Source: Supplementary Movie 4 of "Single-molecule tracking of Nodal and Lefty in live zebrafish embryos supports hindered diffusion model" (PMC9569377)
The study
The authors image single molecules of secreted signalling proteins, the Nodals (Cyclops, Squint) and their inhibitors (Lefty1, Lefty2), in living early zebrafish embryos (128-cell to sphere stage) with a reflected light-sheet microscope.

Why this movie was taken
It is the Lefty1 example in a set with one movie per protein. Embryos were injected with a very small amount of Lefty1-HaloTag mRNA; the HaloTag was labelled with the dye JF549. Left: raw fluorescence, single labelled molecules as bright spots; small cyan circles probably mark detected spots (not explained). Right: map building up the number of detections per small pixel bin over the movie (Viridis colours, brighter yellow = more). Outlines, drawn from a membrane-GFP signal not shown here, mark extracellular regions: blue, cell-cell interfaces (two cells closely apposed); red, extracellular cavities (where more than two cells meet). 11.7 ms per frame, about 11.7 s in total. Scale bar 5 µm.

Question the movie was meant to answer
Where are Lefty1 molecules detected, and how do they move, in the different regions of the tissue?

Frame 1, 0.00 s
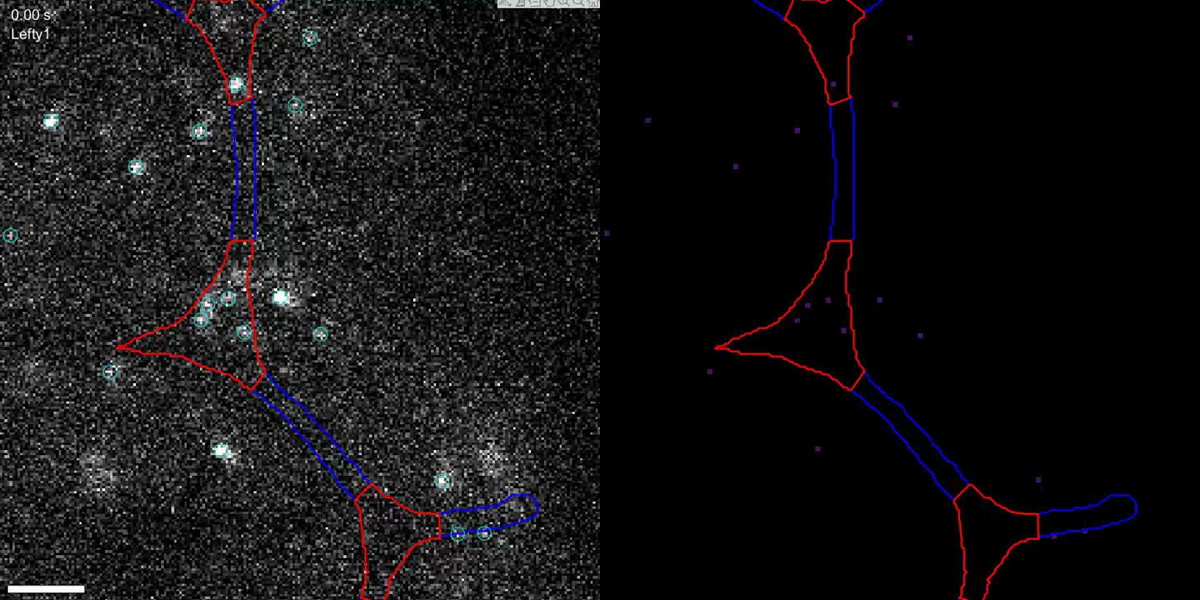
These are cells of an early zebrafish blastoderm, packed so that pairs meet along narrow interfaces and groups of three or more leave fluid-filled cavities between them. Cells make Lefty1, a TGF-β-family protein, in the secretory pathway and release it into this extracellular network. From other work, Lefty1 blocks signalling by binding Nodal and its EGF-CFC co-receptor, and it spreads farther than Nodal, so inhibition can outreach activation. How far it travels should depend on how much of it moves freely and how much is held at cell surfaces. The movie probes this one labelled molecule at a time, with expression kept sparse.

At this instant about 18 spots are detected. Four lie in or at the edge of the central cavity and one in the cavity above it, while the two long interfaces hold none; two sit along the border of the short lower interface. Many others, including several of the brightest, lie over cell bodies; these are probably Lefty1-HaloTag in secretory or endocytic vesicles, perhaps several molecules together, though free dye or molecules bound to the membrane above or below are possible. The detection map holds only single counts, so neither preference for a region nor mobility can be judged yet. Very fast molecules may also blur within an exposure and escape detection.

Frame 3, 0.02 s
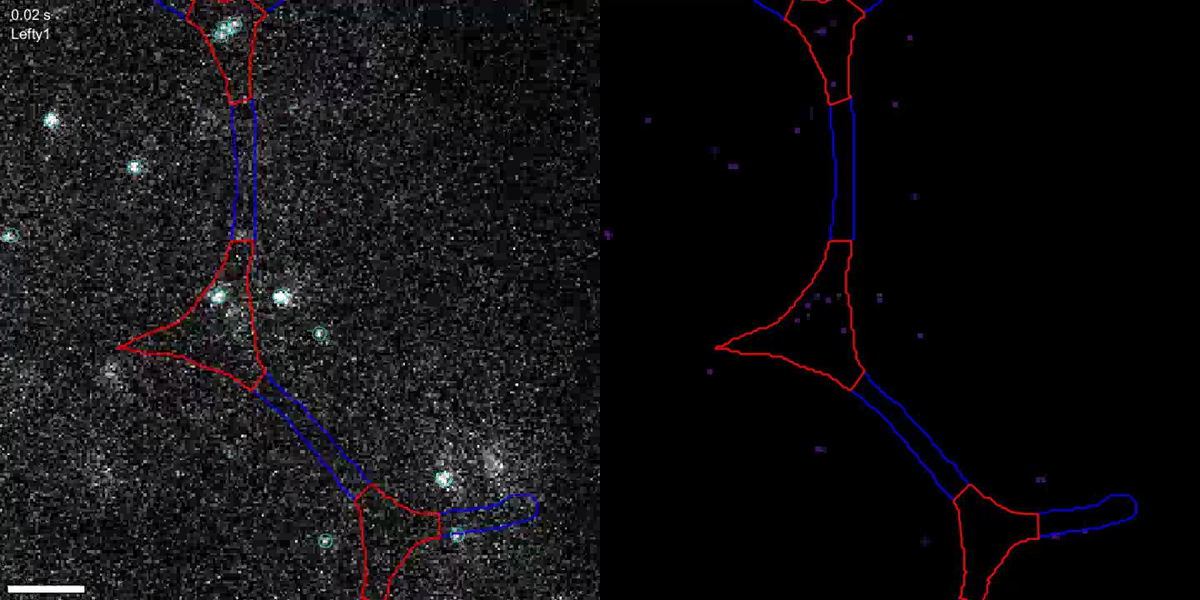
Within about 23 ms, Lefty1 already shows two kinds of behaviour. Over the cell bodies, several spots barely move, staying within roughly 0.2 µm, as expected for protein held in a vesicle or on a membrane. One near the border of the short lower interface also stays, so it may be bound at the cell surface.

In the cavities almost nothing keeps its place. The four faint central detections give way to one bright, compact spot, and the bright one in the upper cavity is replaced by an elongated pair several micrometres away. This suggests fast diffusion in fluid, though identities cannot be matched across such gaps. A fast molecule can smear into several detections, so the earlier four may not have been four molecules.

One bright spot in the lower-left cell is gone, after the map had added a second detection beside the first. Such an abrupt loss suggests a single dye bleaching or blinking, but it may have left focus. The long interfaces still hold no detections.

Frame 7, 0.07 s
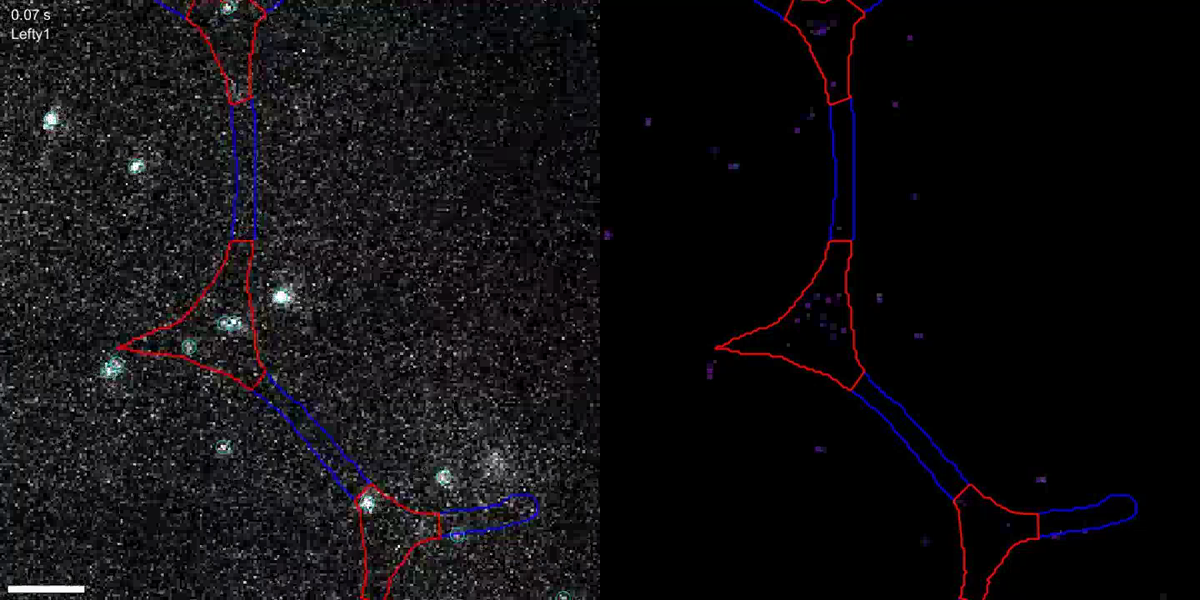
Lefty1 in the cavities stays mobile while molecules over the cells largely hold position. The central cavity's bright spot is followed 23 ms later by one about 1.3 µm away, and after another 23 ms by an elongated pair about 1.7 µm from that and a fainter spot elsewhere. If this is one molecule, such steps imply diffusion of roughly 15 to 30 µm²/s, the order expected for a free secreted protein: fluorescence correlation work in zebrafish modelled free Nodal with 60 µm²/s and found Lefty1 similar to Nodal [PMC4887204]. Exchange between molecules is possible.

The upper long interface yields its first detection, just above the central cavity, but it is gone 23 ms later, so it was at most a brief visit. A bright molecule also appears where the lower long interface meets the lower cavity and shifts less than a micrometre into it, slower than its neighbours, perhaps through transient surface binding.

A glow outside the central cavity's pointed tip sharpens almost in place, probably Lefty1 in a vesicle or on membrane coming into focus. The lost lower-left spot is back at its old position with under half its first brightness, as if one dye of several had bleached and another had blinked, although a shift in depth fits too.

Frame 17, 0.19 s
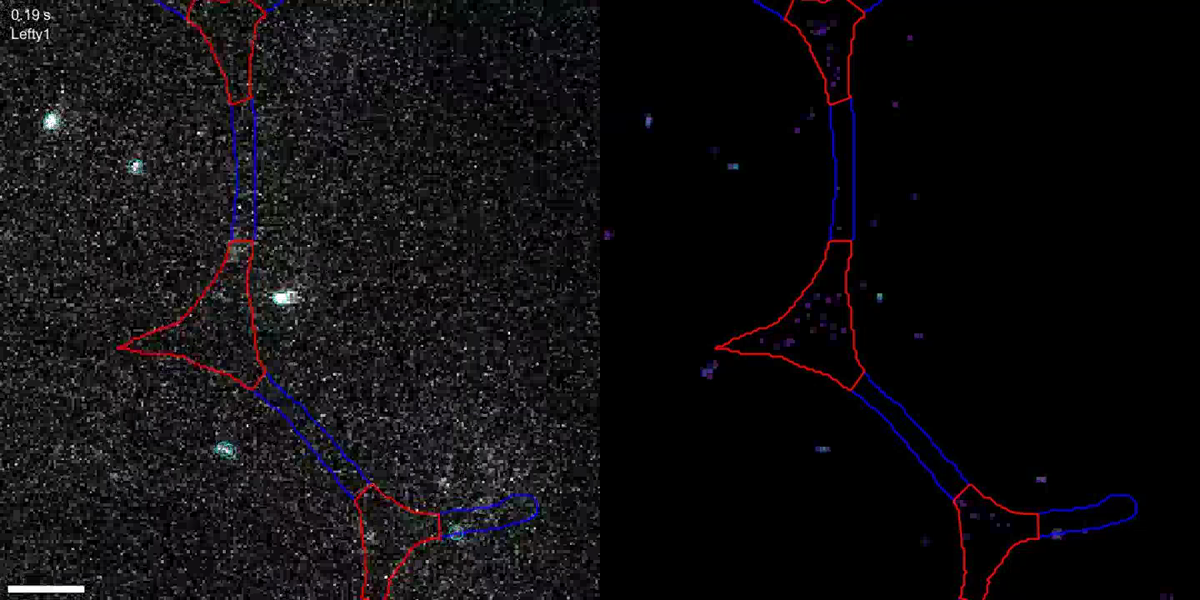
The map begins to separate the two behaviours: Lefty1 over the cells adds counts to the same few bins, while Lefty1 in the cavities scatters single counts over many. In the central cavity, detections shift into the pointed arm, form a short chain of three, then vanish within about 25 ms. By 0.19 s only a faint glow remains at its upper neck. Fast molecules crossing the thin light sheet would do this, though bleaching could contribute.

The upper long interface yields one more detection, gone by 0.14 s, so neither visit shows lasting binding. The spot at the border of the short lower interface keeps collecting counts nearly in place, supporting surface attachment. The molecule entering the lower cavity goes about a micrometre deeper and dims, so any earlier binding was brief at most.

Outside the cavity's tip, the spot brightens, broadens, fades and disappears, probably a vesicle or membrane patch passing through focus. Its neighbours over the cells mostly persist.

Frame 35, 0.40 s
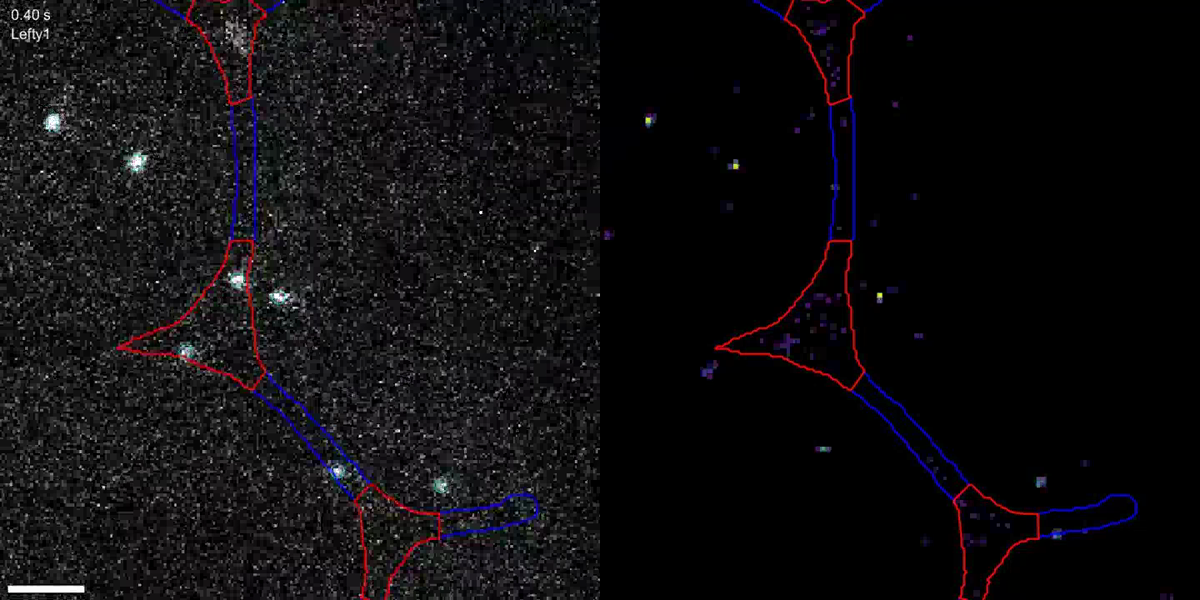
Lefty1 now enters the long interfaces between paired cells, and one molecule is held there for a moment. A bright molecule appears near the top of the upper interface at 0.28 s. At 0.30 s that spot is gone and another sits about 4 µm farther down, against one wall. It stays within about 0.2 µm until 0.35 s, at the same site as the interface detection at 0.09 s, and is gone at 0.37 s. Repeated arrival and a stay of about 50 ms suggest a surface binding site, or a spot just inside the neighbouring cell. The 4 µm jump is long for one protein in 23 ms, so the two spots are probably different molecules.

In the lower interface, one spot shifts about 1 µm toward the lower cavity between 0.37 and 0.40 s, so these gaps probably still permit diffusion between cavities.

The spot at the border of the short interface dims from 0.28 s and is gone by 0.40 s, more like a shift in depth than a clean single-dye loss.

Cavity Lefty1 keeps relocating or blurring into a glow. Three bins over cells now dominate the map, but they report one persistent object counted repeatedly, meaning dwell time rather than abundance. The lower-left spot has faded out again.

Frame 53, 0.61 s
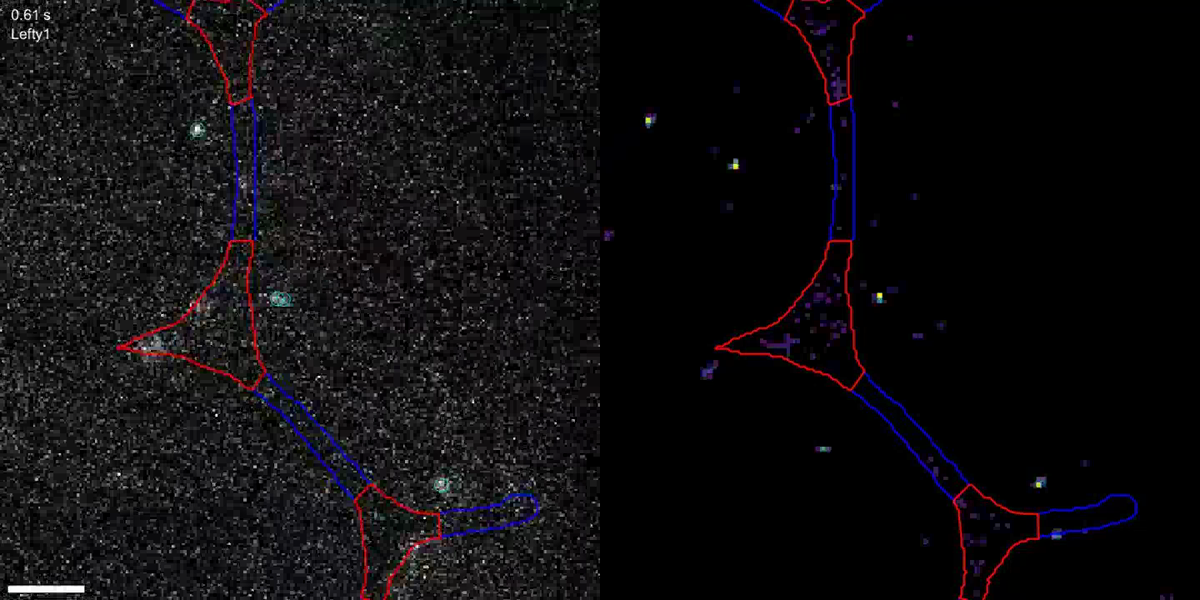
Lefty1 keeps moving through the extracellular fluid while the long-lived population over the cells begins to drop out. Of the two steady spots in the upper-left cell, one vanishes in a single step between 0.42 and 0.44 s; the other keeps its place and brightness until 0.58 s and is gone at 0.61 s. Such one-step losses suggest that each carried a single dye that bleached. The spot beside the central cavity behaves differently: at 0.47 s it falls abruptly to about a third of its brightness and then flickers on at the same site, so it probably held at least two labelled molecules. The steady objects are therefore a mixture, and leaving focus remains possible for any of them.

At the neck of the upper cavity, Lefty1 lingers from 0.42 to 0.49 s within about a micrometre, adding a small cluster of counts. A molecule then appears just inside the adjoining interface at 0.56 s, followed by a faint smear farther along at 0.61 s. This fits slowed entry followed by diffusion along the gap, but continuous identity is unproven. In the central cavity, one spot shifts about 1 µm between 0.51 and 0.54 s, and by 0.61 s only diffuse glows remain there.

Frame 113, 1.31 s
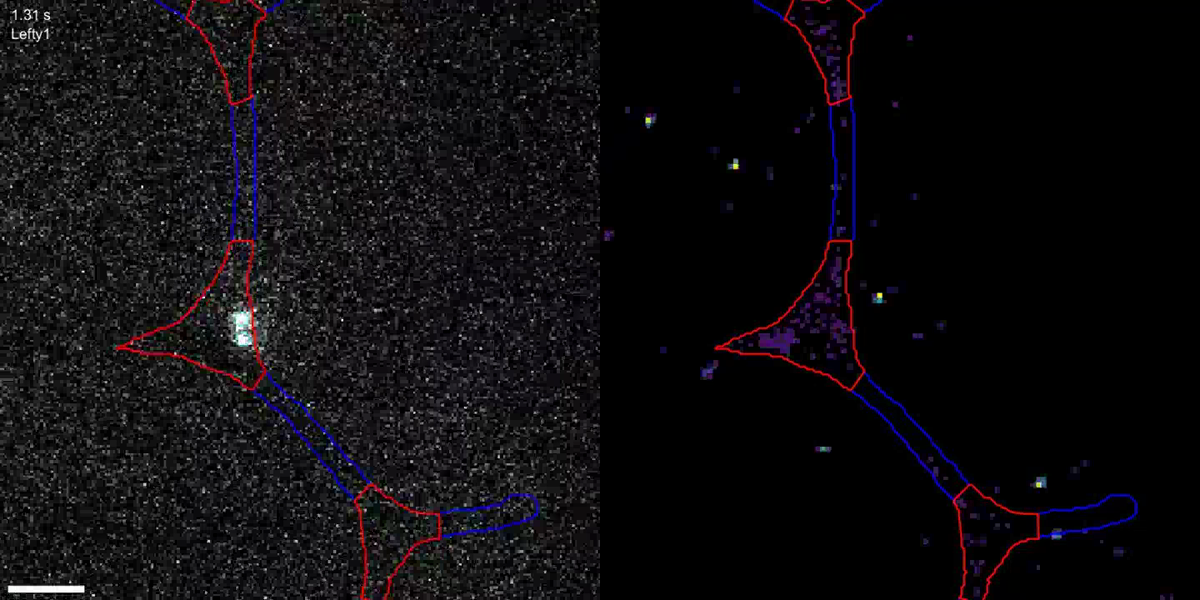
Lefty1 is now seen mainly as mobile molecules in the cavity fluid, because the last steady spots over the cells drop out. The remnant beside the central cavity fades out by about 0.84 s. The spot above the short interface, which had lost about half its light by 0.19 s and then held level, vanishes between 0.89 and 0.91 s. Two-step loss at one site fits at least two dyes bleaching on molecules held in the light sheet. Mobile Lefty1 can instead be replenished by unbleached molecules diffusing into the sheet, so the late signal may overstate the free fraction.

In the central cavity, detections turn up mid-cavity, at the upper neck, in the pointed arm and near the wall. The map fills with low counts, densest at the arm's base, suggesting mobile molecules that are confined or slowed there, or repeated visits. At 0.66 s and again at 1.31 s the cavity signal carries three to four times the light of one held spot. The first fills separate patches and the second is a compact pair, so several molecules are probably present, though a larger particle is possible. The interfaces gain only a few counts.

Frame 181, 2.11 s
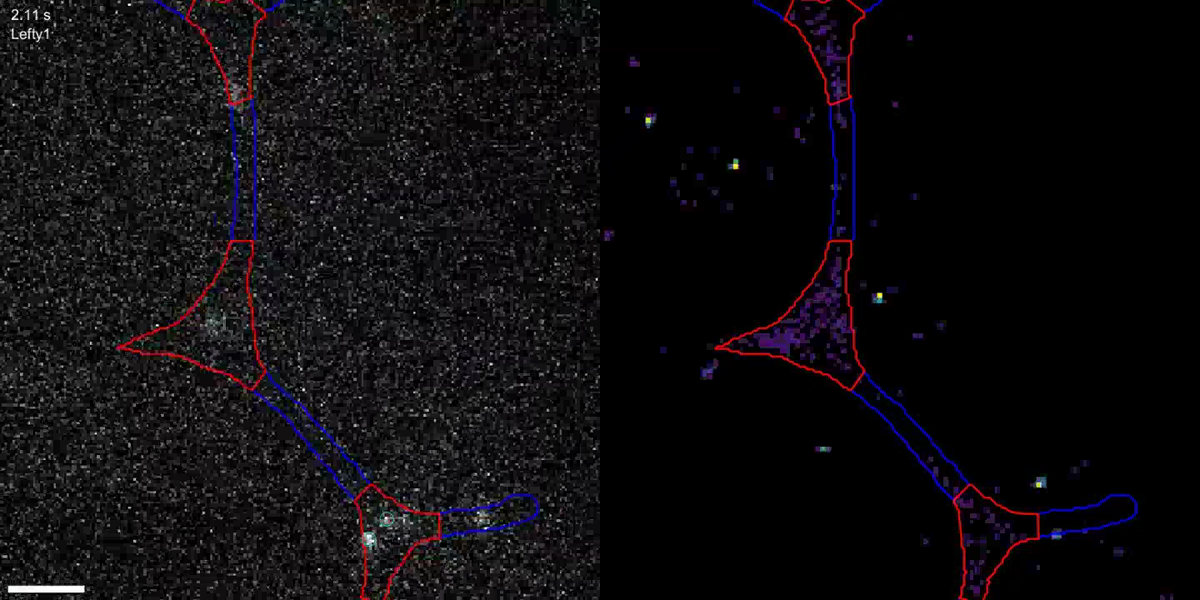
Lefty1 remains almost wholly mobile: none of the steady spots over the cells has returned, as expected if their dyes bleached. The bright pair in the central cavity gives way to a diffuse glow by 1.45 s. Nothing clear is left by 1.59 s, yet a broad glow with a detection is back at 1.71 s. Molecules, or one bright particle, probably keep crossing the light sheet, and the cavity's map fills further.

The upper-left cell adds an exception to the earlier picture of static signal over cells. A bright object appears there at 1.59 s and is followed until 1.68 s, relocating 1.6 to 2.4 µm between exposures 23 ms apart and leaving about a dozen counts over roughly 4 µm. If it is one object, it moves at tens of µm²/s, far too fast for a vesicle or a motor. It is more likely free Lefty1 in fluid above or below the cell.

At 2.01 s a bright molecule sits just inside the top of the upper interface and is gone within about 50 ms, another brief visit from the cavity above. By 2.11 s, Lefty1 occupies the lower cavity, with its brightest spot at the wall, and a fainter spot lies inside the short interface.

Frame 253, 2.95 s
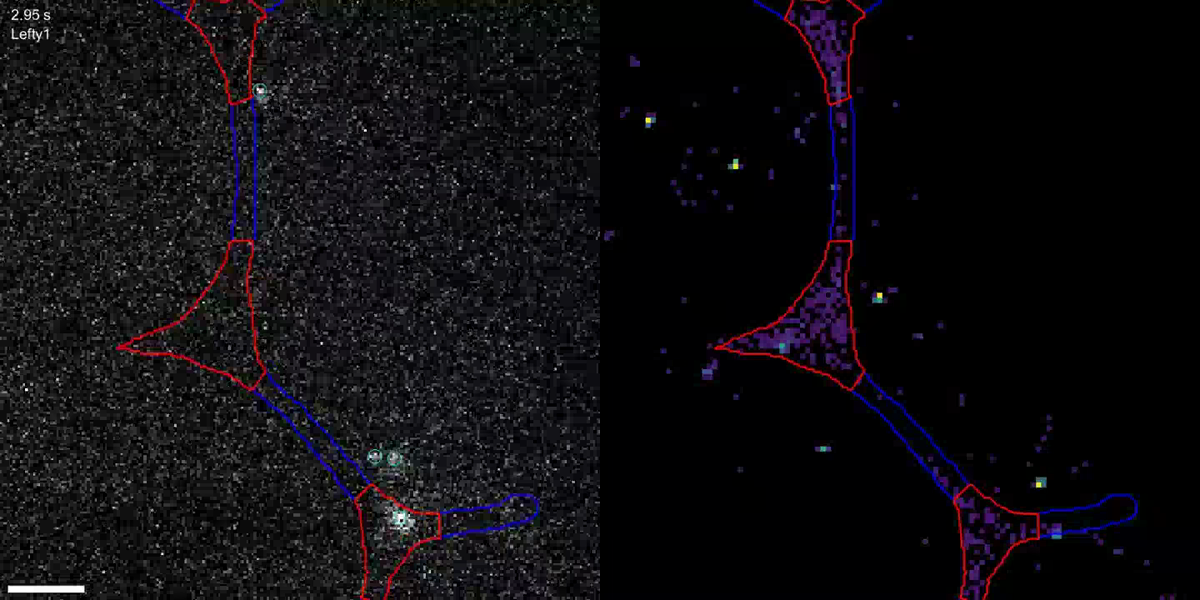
Mobile Lefty1 still dominates, but one molecule is now held inside a cavity. A spot near the lower wall of the central cavity's pointed arm appears at 2.46 s, stays within about 0.2 µm for roughly 0.3 s while other molecules pass close by, and disappears abruptly after 2.74 s. The map gains its first clearly repeated cavity bin there. This suggests binding to the cell surface, ended by release or by bleaching. Slowed diffusion in the narrow arm would not keep it in one bin.

At the same time Lefty1 enters the upper interface from the cavity above: a bright spot at that cavity's neck at 2.48 s is followed by spots about 2 and then 3 µm farther along at 2.50 and 2.53 s, as expected for free diffusion into the gap if it is one molecule.

Elsewhere, Lefty1 comes and goes: a bright pair crosses the central cavity at 2.67 s, and at 2.39 and 2.81 s the field is nearly empty, as expected for few molecules entering and leaving the light sheet. A signal over the cell beside the lower cavity at 2.90 to 2.95 s relocates by 2 µm or more per exposure. That is too fast for a vesicle and probably means Lefty1 in fluid outside the focal plane, so position over a cell does not prove it is intracellular.

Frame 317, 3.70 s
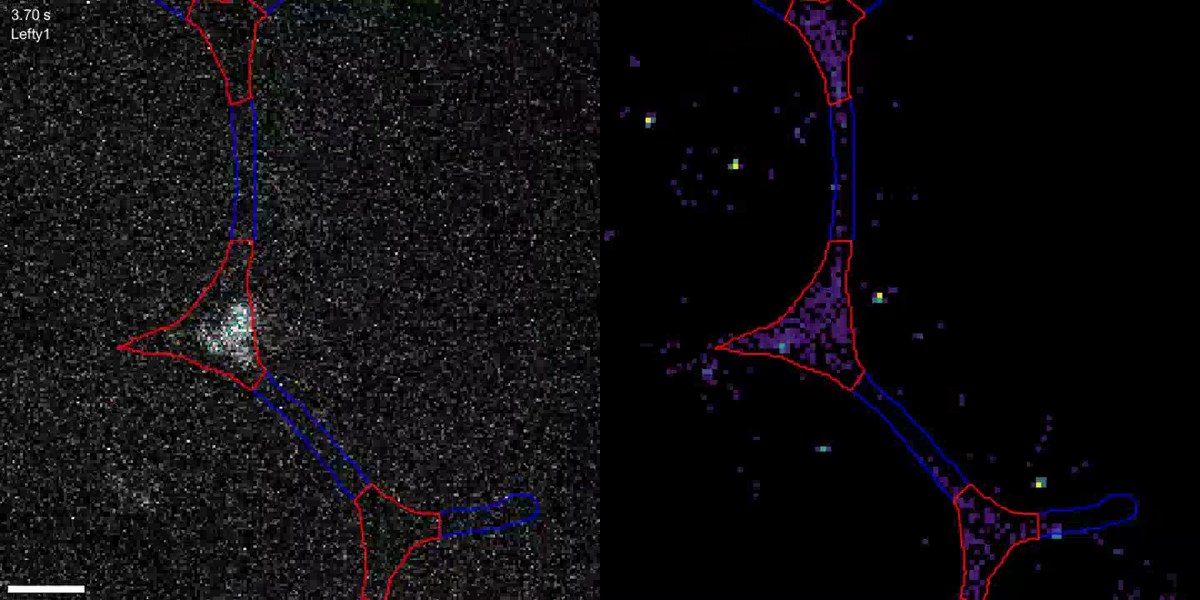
Lefty1 continues to turn over in the cavity fluid, and the interfaces gain essentially no counts. The bright spot in the lower cavity and the pair just outside it are gone by 3.09 s, when the field is nearly empty. Faint glows then show up at different places in the central cavity, at its lower corner, upper part and then along one wall, without settling at any of them.

At 3.70 s a glow about 4 µm across fills much of the central cavity and is split into several detections. It carries about five times the light of one of the early held spots, so it is probably several molecules or a multiply labelled particle, moving fast or out of focus. Part of the cavity's dense map may therefore come from a few bright objects counted many times, so it is a poor measure of molecule number.

Outside the cavity's tip, a bright spot is seen in five successive views from 3.37 to 3.46 s and shifts about 1 µm between each. If it is one molecule, that is of the order of 10 µm²/s, too fast for a vesicle. Lefty1 there is probably moving in extracellular fluid, slower than in the open cavity.

